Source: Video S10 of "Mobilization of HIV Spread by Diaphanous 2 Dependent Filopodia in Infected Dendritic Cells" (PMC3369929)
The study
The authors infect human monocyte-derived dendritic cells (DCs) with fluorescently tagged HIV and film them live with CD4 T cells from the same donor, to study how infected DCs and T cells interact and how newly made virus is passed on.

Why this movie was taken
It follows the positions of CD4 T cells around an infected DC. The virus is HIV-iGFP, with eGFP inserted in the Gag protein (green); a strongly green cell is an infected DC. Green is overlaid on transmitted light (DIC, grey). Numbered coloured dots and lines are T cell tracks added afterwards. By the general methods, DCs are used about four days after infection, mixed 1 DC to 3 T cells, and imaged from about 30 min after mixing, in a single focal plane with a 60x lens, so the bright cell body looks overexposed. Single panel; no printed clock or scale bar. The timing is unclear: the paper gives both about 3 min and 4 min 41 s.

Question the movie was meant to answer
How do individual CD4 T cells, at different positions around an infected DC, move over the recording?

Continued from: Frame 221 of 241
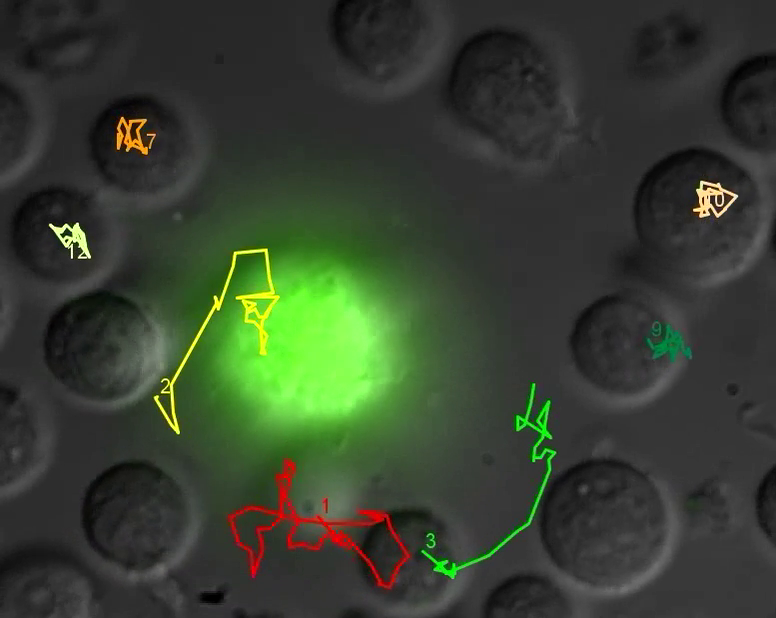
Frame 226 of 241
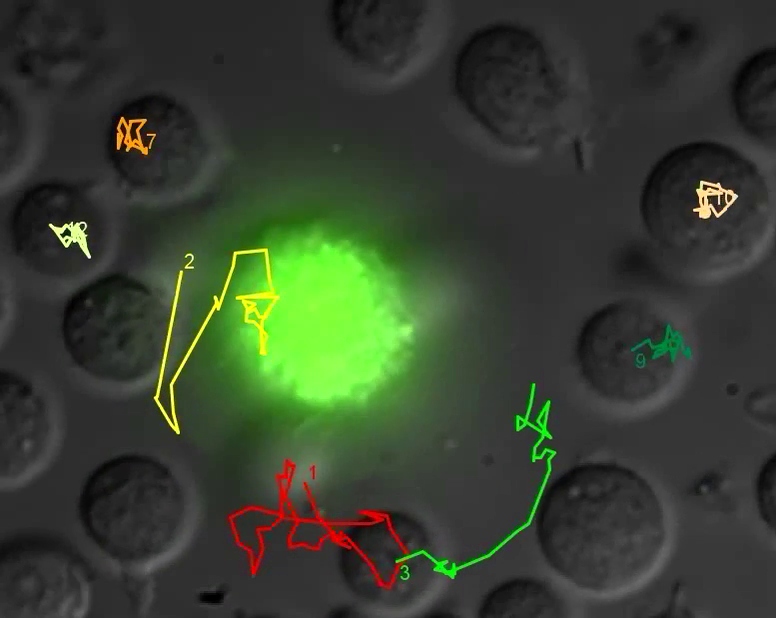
The DC keeps moving away from cell 1's side, shifting about one-sixth of its width toward its upper shoulder and cell 9's side. Its margin sharpens into short spikes, consistent with filopodia coming back into the focal plane. A pale, blurred patch with a dark shadow appears late on cell 9's side; it could be a T cell at another height or a spreading DC veil, and it does not reach cell 9.

Cell 1's pale body again edges after the DC, while cell 3 slips sideways by about a fifth of its diameter. Their separation argues against the two cells being held together. Cell 7 and the untracked cell beside the DC shift the same way as the DC, so local flow or crowding may contribute.

Cell 2's track jumps up the flank in one late step. Its pale body has been sliding up the neighbour's DC-facing side frame by frame and now stands clear above it, so the jump is a catch-up of a gradual movement in the DC's direction, not a burst of crawling. The distant polarised cell smooths into an oval, leaving a short, straight fibre, possibly retraction. No T cell clearly gains Gag.

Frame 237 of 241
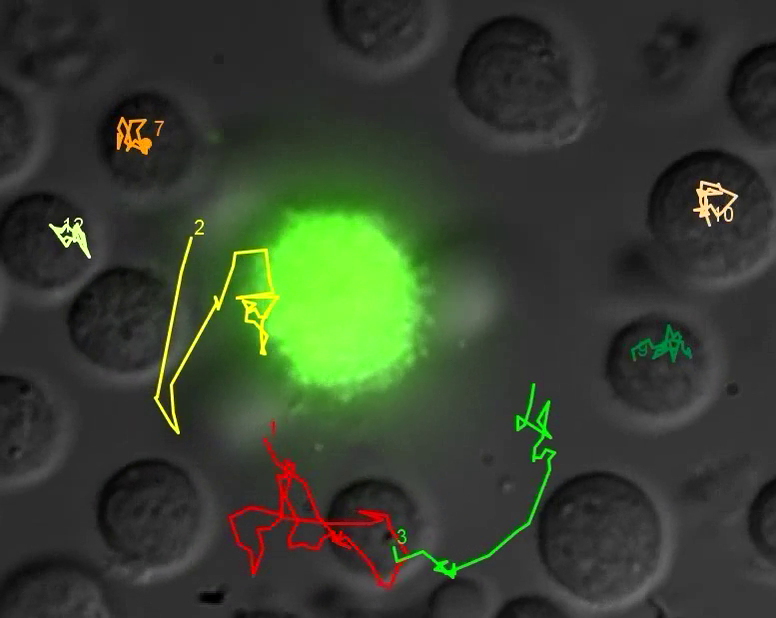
Cells 1 and 2 now both move with the retreating DC. Cell 1's pale, blurred body glides about half a T cell diameter along the base toward cell 2's flank, mostly in the second half, as the DC shifts about a sixth of its width toward its upper shoulder. Cell 2's pale body, also out of focus, separates from the untracked neighbour and travels up to the DC's shoulder, ahead of its track. Loose tethering by filopodia would explain two cells keeping up on different sides; crawling or being drawn along by local fluid would also fit, and no contact is resolved. Cell 3, in better focus, advances by about a third of its diameter, narrowing its gap. Cells 9 and 12 move outward on opposite sides, so one common flow cannot explain everything.

The DC retracts its blunt corner and rounds up with fine spikes, consistent with cortical remodelling. The pale patch on cell 9's side becomes a compact, blurred body, probably a T cell at another height.

The distant polarised cell spreads a ragged fringe, then rounds up without DC contact. A faint Gag-positive speck appears beside cell 7, but does not establish transfer.

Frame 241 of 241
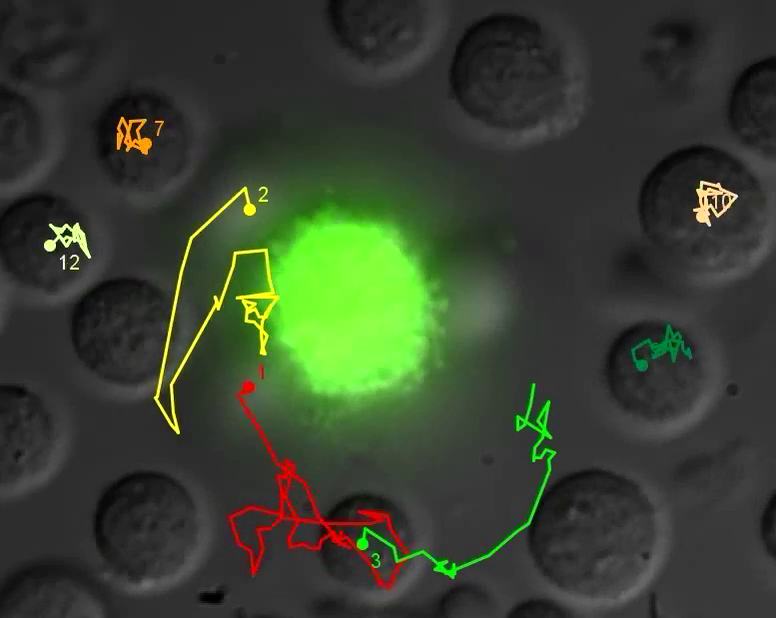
The DC drifts slightly toward cell 9's side and its base, by less than a tenth of its width, ending its recent climb. Cell 3 and untracked T cells below and beside it shift a similar distance toward the base, while cells 7 and 10 do not, so local flow or crowding may contribute. The DC's spikes stand out more on cell 9's side, consistent with continuing filopodial activity.

Cell 1's pale body moves slightly against this drift, narrowing its gap with the DC, which favours crawling or weak traction. Its first long track step is mainly a catch-up. Cell 2's track now lands on the pale body at the DC's upper shoulder, which had travelled there gradually.

Overall, nearby cells 1, 2 and 3 rearranged around the DC. Cells 1 and 2 stayed beside it although it moved about one T cell diameter, as loose tethering would allow, while cell 3 was left behind. Cells 7, 10 and 12 only jittered, with the steadily spreading but undirected wander expected of passive cells; cell 9 drifted inward and partly back. Filopodial tethers and brief contacts probably contributed, but no stable synapse or Gag transfer was shown.

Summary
Dendritic cells present a changing surface that T cells scan through brief adhesions, and productively infected DCs can carry new virions on long 'viral filopodia' (PMC4652184). Here a DC strongly expressing Gag-iGFP bristles with spikes and throws off Gag-positive specks, which the authors track as filopodial tips in a second movie of this same field. That movie is given as 4 min 41 s, so a frame is probably about 1.2 s.

T cells 1–3 first shift locally (1–52). Cell 1 climbs the DC's flank and reverses (52–103). Cell 3 separates from the DC (from about 103) as a thin filament stretches across the gap, then circles below its base, where cell 1 converges on it (141–171). The DC moves toward them (171–179), then toward its upper shoulder (199–237), ending about half its width from its start. Cell 1 lags, then follows; cell 2 also moves up with the DC (216–241), out of focus. Cells 1 and 2 finish about as far from the DC as they began, whereas cell 3 finishes farther away. No T cell clearly gains Gag.

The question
Partly answered. T cells starting beside the DC moved most, each on its own path. Cell 1 went back and forth along the flank and base and later followed the DC. Cell 2 slipped around the shoulder, down the flank and back up. Cell 3 left and travelled below the base without returning to visible contact. Distant cells 7, 10 and 12 stayed within about a third of a diameter, while cell 9 drifted up to about three-quarters of a diameter toward the DC (by 221) and then partly back. The distant cells' squared displacement grew in proportion to time, as for passive diffusion, whereas the DC's grew faster, as for persistent movement.

This fits loose tethering of neighbours, the authors' reading of the same field, but blurred bodies, late track updates (179, 205, 216, 225), DC movement and possible flow limit it. With three nearby cells and one plane, attachment and a general position effect are not established.

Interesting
1. Cells 1 and 2 kept roughly their starting distance from a DC that moved about one T cell diameter, and cell 1's climb (about 0.8 diameter in some ten frames) was fast for average crawling. Filopodial tethers could pull or hold T cells; crowding could contribute. Low to moderate confidence. Test with DC-centred 3D tracks, dimmer exposure that resolves filopodia, uninfected DCs, Diaph2 knockdown, and blocking Env–CD4 or ICAM-1/LFA-1.

2. Neighbours repeatedly blurred beside the DC while distant cells stayed sharper, and pale bodies appeared at its margin (60–80, 176–241). T cells may climb over or under the DC, hiding contacts from one plane. Moderate confidence in height changes, low in climbing. Test with fast volumetric imaging of membrane-labelled cells.

3. Untracked cells also made processes without visible DC contact. One distant cell extended and withdrew processes twice (82–124, 158–241), and a process reaching cell 1 stretched into a strand and vanished (124–156), perhaps a T cell–T cell tether or uropod. The distant cell could be a T cell or an uninfected DC. Moderate confidence in the shapes, low in attachment. Test with CD4, DC and uropod markers, and T cells cultured alone.

